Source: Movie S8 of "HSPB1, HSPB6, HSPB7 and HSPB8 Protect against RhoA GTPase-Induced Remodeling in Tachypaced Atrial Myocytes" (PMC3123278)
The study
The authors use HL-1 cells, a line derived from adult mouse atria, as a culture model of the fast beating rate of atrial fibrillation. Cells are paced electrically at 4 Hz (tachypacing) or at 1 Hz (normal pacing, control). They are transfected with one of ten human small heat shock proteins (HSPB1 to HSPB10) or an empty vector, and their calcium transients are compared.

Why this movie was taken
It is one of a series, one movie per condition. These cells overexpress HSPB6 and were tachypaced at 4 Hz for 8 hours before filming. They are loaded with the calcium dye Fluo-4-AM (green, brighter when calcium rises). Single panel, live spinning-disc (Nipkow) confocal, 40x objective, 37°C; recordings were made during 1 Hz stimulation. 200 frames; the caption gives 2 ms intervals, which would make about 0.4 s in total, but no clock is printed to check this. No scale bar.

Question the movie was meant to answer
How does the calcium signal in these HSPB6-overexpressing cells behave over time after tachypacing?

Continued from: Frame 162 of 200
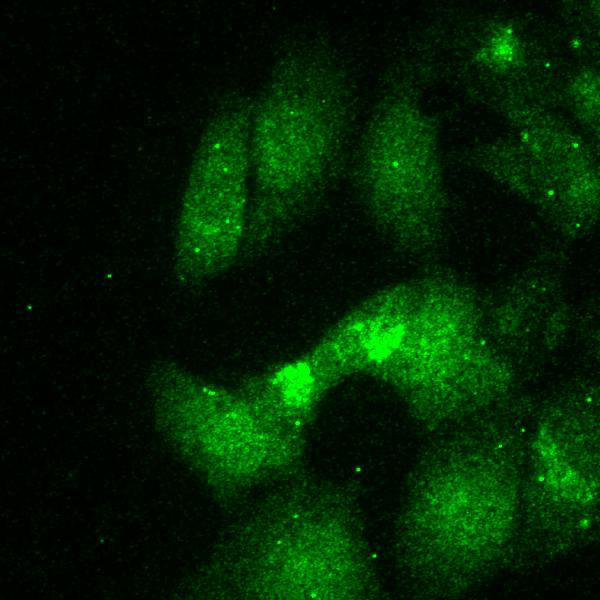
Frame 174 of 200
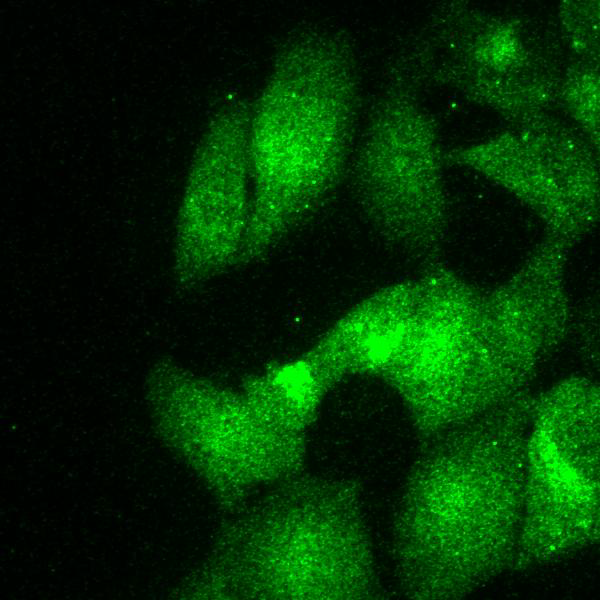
The responding myocytes rest after their fifth beat, then release calcium a sixth time on schedule. The arch's slow tail is nearly gone by about frame 166, with only flicker afterwards until 172, so it had some diastole again. By frame 174, Fluo-4 has risen sharply in the broader paired cell, the pointed cell, the arch with its dim neighbour, the right-edge cell and the rounded lower cells. Five intervals of about 30 frames, without a visible dropped or extra beat, favour steady 1 Hz capture and repeated reloading of the sarcoplasmic reticulum.

As they brighten, the pointed cell and the arch's neighbour meet at the corner of the gap, so gap junctions could help synchronise these two. The broader paired cell still looks separate from them.

The right-edge cell's patch borders a dimmer oval, probably its nucleus, which supports a perinuclear origin. The narrow paired cell and third elongated cell again rise only slightly.

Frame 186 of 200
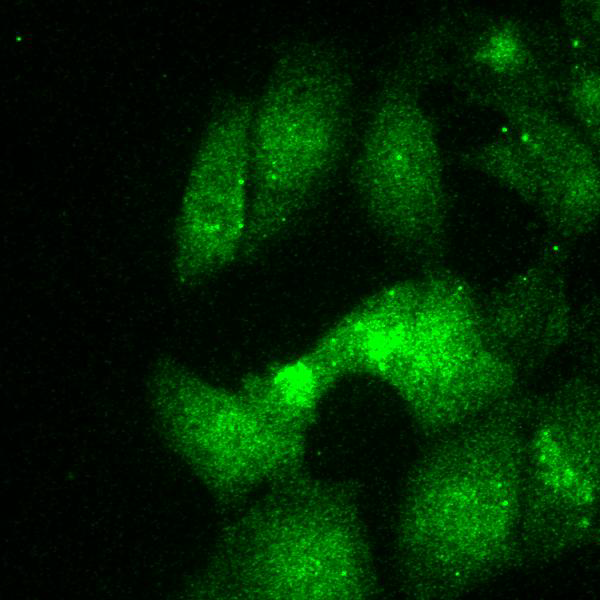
The responding myocytes pass the peak of their sixth beat and clear its calcium, with the same differences between cells as before. From frame 174 to 176 the right-edge cell already dims while the arch's right-hand core and second granular area merge in saturation. Much of that merging is a field-wide flicker crest at 176, which also brightens the narrow paired cell. Apart from it, the arch reaches its peak level by about frame 175 and then holds a plateau to about frame 180 while the right-edge cell falls. Prolonged release, slow removal or heavy dye buffering could sustain it.

The right-edge cell loses about half of its diffuse signal by frame 178, leaving the granular remnant. The arch's neighbour reaches half by about frame 180, and their border sharpens. The broader paired cell falls below its narrow, weakly responding partner by about frames 182 to 183. At frame 186 the arch, lower-left and lower-middle cells are only about half recovered. The rebrightening at 180 and 184 is shared by all cells, so it is probably flicker, not extra release. This repeatable order suggests stable cell-specific calcium handling; whether HSPB6 contributes needs the controls.

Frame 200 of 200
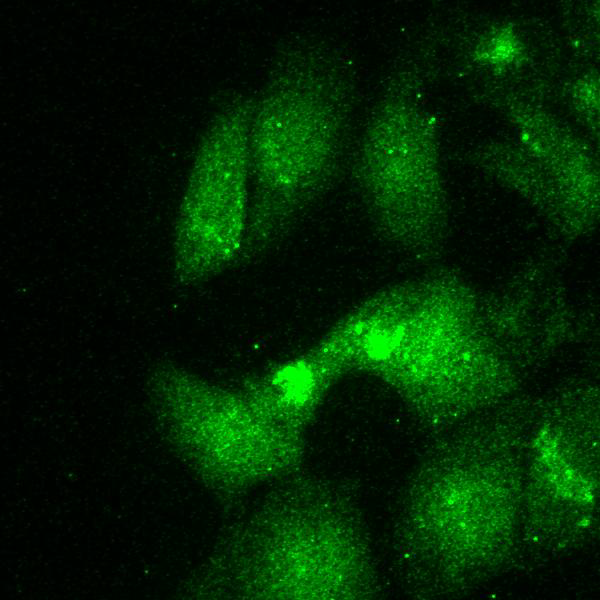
The responding myocytes finish clearing their sixth beat and return to diastole, as SERCA and the exchanger bring cytosolic calcium back down. The arch is among the last: its diffuse Fluo-4 signal falls through about frames 195 to 198, and its saturated areas contract to compact cores, as expected for trapped dye. The brightening at 188 and the slight rise at 200 also involve non-responding cells, so they are probably flicker. No extra release is evident, and the next beat, predicted near frames 202 to 203, falls just beyond the recording.

Over the movie, these HSPB6-overexpressing cells sustain six regular transients after tachypacing, with cell-specific clearance, beside two neighbours that barely respond. Their resting signal also stays level from beat to beat, so there is no sign of calcium building up in diastole or of marked bleaching. At about 33 ms per frame this spans roughly 6.6 s, not 0.4 s. Counting back one interval puts frame 1 in the decay of an earlier beat, supporting that correction. Whether HSPB6 preserved transient size needs the empty-vector controls, because saturation and non-ratiometric dye limit comparison here.

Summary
These HL-1 atrial myocytes run a repeating calcium cycle: the sarcoplasmic reticulum releases calcium through ryanodine receptors, probably triggered by L-type current, then SERCA and the sodium-calcium exchanger clear it. Fluo-4 reports only the cytosolic rise and fall. The movie opens in the decay of an earlier beat. Six transients then begin near frames 23 to 24, 53, 83, 113, 143 and 173, each rising within two to four frames. The sister movies of normally paced and tachypaced HL-1 cells keep the same 30-frame rhythm, so it is almost certainly the 1 Hz stimulus. Frames are then about 33 ms apart and the movie lasts about 6.6 s; the captioned 2 ms would imply about 17 beats per second.

The responders start within about one frame of each other but recover differently. The right-edge cell loses half its rise within about 100 to 170 ms of its peak. The arched region and the lower-left and lower-middle cells take roughly 200 to 500 ms. The narrow paired cell and third elongated cell rise only about 12 to 15%. By frame 200 the responders are back near rest.

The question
After tachypacing, the responding HSPB6-overexpressing cells produce regular, repeated calcium transients, with no visible dropped beat, extra release or progressive failure, and a steady resting signal. Frames 54 and 144 show the upstroke, 108 and 200 the recovered state, and 149 the uneven decay between them. Responses range from about threefold over rest in the pointed cell to about 1.4-fold in the lower-left cell.

The movie answers clearly that transients persist. Against the sister movies, measured the same way and averaged over cells, peak signal is about 1.55 times rest here, about 1.25 times after tachypacing alone, and about 2.2 to 2.5 times after normal pacing. That fits partial preservation by HSPB6. It is one field per condition, with saturation in the arch, a different background level in the tachypaced movie and non-ratiometric dye, so it cannot prove protection; many fields per condition would be needed.

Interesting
1. The narrow paired cell barely responds beside a firing neighbour throughout. Its small rise follows its own outline, so it may be a weak transient, although scattered light is not excluded, especially for the third elongated cell. It may be poorly coupled, release little calcium, or hold calcium high; it does contain dye. The parent HL-1 line is known to be functionally heterogeneous (PMC3938655). I am confident of the difference, not its cause. Voltage dye, caffeine and connexin staining would separate these, and an HSPB6 tag would test expression.

2. Clearance speed is cell-specific and largely repeatable: the right-edge cell and the arch's neighbour recover early, the broader paired and pointed cells next, the arch with the lower-left and lower-middle cells late. The arch is clearly last only on the third beat. This could reflect SERCA, phospholamban or exchanger activity. HL-1 clones with comparable transient size can differ more than twofold in half-relaxation time (PMC3938655). I am fairly sure of the order, less of the cause, since dye load and saturation could prolong the arch's signal. Lower dye load, a ratiometric indicator and caffeine with exchanger block would test it.

3. The lower-middle cell lags on every beat, with only about a tenth of its rise made when the broader paired cell has made more than half. Slower conduction or slower release could cause this; faster imaging with a voltage dye would tell.

4. Bright patches in the right-edge cell and arch swell during beats and shrink to persistent cores. Compartmentalised dye beneath responsive perinuclear cytoplasm is likely; real organelle calcium is possible. Organelle markers and targeted calcium sensors would distinguish them.

